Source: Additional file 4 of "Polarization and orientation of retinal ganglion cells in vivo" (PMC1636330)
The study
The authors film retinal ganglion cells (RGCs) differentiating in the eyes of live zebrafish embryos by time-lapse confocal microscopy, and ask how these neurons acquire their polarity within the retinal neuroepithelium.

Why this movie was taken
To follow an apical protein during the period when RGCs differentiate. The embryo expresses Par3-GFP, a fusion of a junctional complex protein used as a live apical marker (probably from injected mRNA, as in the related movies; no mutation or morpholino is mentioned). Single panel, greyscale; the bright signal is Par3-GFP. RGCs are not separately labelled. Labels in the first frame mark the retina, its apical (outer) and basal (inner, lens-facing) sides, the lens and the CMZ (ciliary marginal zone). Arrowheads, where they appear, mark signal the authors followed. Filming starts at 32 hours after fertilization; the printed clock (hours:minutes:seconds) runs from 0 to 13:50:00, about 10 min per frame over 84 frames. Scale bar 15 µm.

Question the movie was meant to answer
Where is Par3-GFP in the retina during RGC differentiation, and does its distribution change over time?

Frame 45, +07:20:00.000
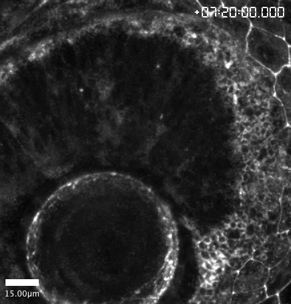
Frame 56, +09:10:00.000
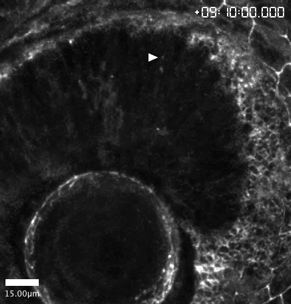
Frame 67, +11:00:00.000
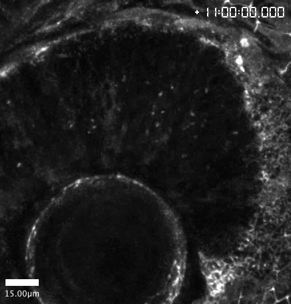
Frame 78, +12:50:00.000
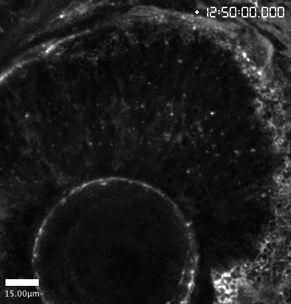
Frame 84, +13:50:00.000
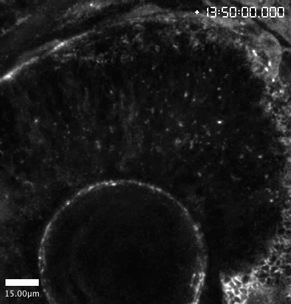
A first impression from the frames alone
Puncta collect in a broad mid-to-inner zone and stop short of the basal margin, possibly near the future inner plexiform layer. Seen: from about 10:40 most puncta occupy the middle and inner retina, with few close to the lens-facing margin. A bright spot that ran basally before 12:30 then stays near mid-depth until 13:50. Known: in zebrafish the inner plexiform layer starts to form at around this age, from RGC dendrites and amacrine processes. Inference: Par3-bearing tips may park on the apical side of RGC bodies where dendrites will form, linking an old apical domain to dendrite position. Amacrine tips or stalled vesicles could give the same zone.

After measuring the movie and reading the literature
Par3 dots gather mid-retina, as paper reported
Dots of an apical polarity protein move inward in the young fish retina and are scarce near its inner edge, but they spread over a wide range of depths rather than stopping at one layer, and the original paper already described and largely explains this.

What cannot be tested comes first: nothing in this movie labels a cell type or a dendrite, so who owns the dots and why they stop is inference.

Newborn retinal ganglion cells span the retina and then withdraw their apical process. The paper uses Par3-GFP to mark its tip. The first reader saw late dots filling a middle-to-inner zone short of the lens side, and proposed that they park where dendrites and the inner plexiform layer will form.

The scarcity near the inner edge is present but modest. Counting from the lens, 3.4% of dots fall in the innermost fifth against 15.5% expected. Allowing for the space between lens and retina, this becomes about 9-10% against 17%; all 20 frames agree in direction, but separate well-spaced frames are mostly not significant. Artificial dots were found equally well at all depths.

Parking in one zone is weaker. Of 50 tracks, 46 move basally. They do slow late in the movie, measured from either edge, which is the best point for a plateau. But speed does not fall at a particular depth below d 0.6, within-track slowing is not significant (n=18), nine long surviving tracks end 15-44 micrometres up, and five of nine still drift basally. A growing apical group makes the final spread close to uniform. The bright dot keeps descending after 12:30 and is flat only in the last four frames.

The source paper largely accounts for this. Its text says the granules do not reach the basal surface and accumulate particularly around the central region. Figure 6a follows dots to their final depth. Figure 3 shows 25 ganglion-cell tips that descend, slow and end at roughly 10-40 micrometres, overlapping the dots here. Some facts fit less well: these dots move more slowly than the early phase of many Figure 3 cells, and sit somewhat higher, so amacrine or horizontal cells, which gather mid-retina, may contribute.

The dendrite link is not supported, though not excluded. Figure 2b marks apical processes where dendrites form at 11:20, so timing alone does not rule it out. But the dots show no thin layer, and in the one Par3-labelled ganglion cell that can be followed, the dot fades during retraction and returns only briefly at the soma.

What is added is a depth count and evidence against a single stopping depth, in one embryo. Par3 filmed with ganglion, amacrine and dendrite labels to 60 hours would settle the rest.

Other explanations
1. Amacrine/horizontal tips as a sizeable share (about 35-40%). For: these cells leave the apical side bipolar and gather at the apicobasal centre (PMC4529032); would suit the higher dots. Against: those movies start at about 44-50 hpf; unlabelled here.

2. Marking of dendrite sites/IPL (about 8%). For: dots slow late; dendrites form on the apical side, and Figure 2b already marks such processes on cell 1 at 11:20, within this movie's time window. Against: endpoints spread over 15-44 µm, no depth-specific slowing below d 0.6, 5 of 9 long tracks still drift; no lasting Par3 on the 1 followed RGC. Missing test: Par3 with dendrite marker in the same cell.

3. Vesicles or overexpression aggregates (about 15% for a sizeable share). For: injected mRNA is likely, and the paper calls them granules. Against: 46 of 50 basal tracks.

4. Imaging effects. The measured basal gap is partly lens-retina space. Bleaching (median 49 to 17) may raise apparent counts; focal drift and apical texture may add apical dots. These do not create the basal motion seen from both edges.

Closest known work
PMC1636330 (opened): the same movie and the same observation. New here: only a depth count, a visibility control, and the lack of a single stopping depth.

PMC4529032 (opened): inhibitory neurons gather at the centre, IPL starts at the RGC/inhibitory-cell interface; cells, not Par3.

PMC4823885 (opened, passages): RGC primary cilium is apical in retraction and dendritogenesis but dynamic in between; nearest to the old-apical-organelle/dendrite idea; another marker. Thin IPL patch at 48 hpf.

PMC2988773 (opened, passages): RGC dendrite orientation; no Par3 data in passages read.

Title/abstract searches found no paper tying Par3 dots to IPL depth; not exhaustive.

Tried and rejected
Automatic apical edge failed late; replaced by a hand-drawn edge, numbers from a check not used. First estimate of the basal gap counted lens-retina space; corrected in a check and weakened. My earlier statement that dendrites form only after this movie ends was wrong: Figure 2b marks them on cell 1 at 11:20. Depth-specific stopping not found. Depth gradient with angle not found (rho -0.17, p=0.67, n=9). IPL depth not measured from file 2 because the projection is oblique. Centrin depths use rough geometry and are not used as evidence for a limit.

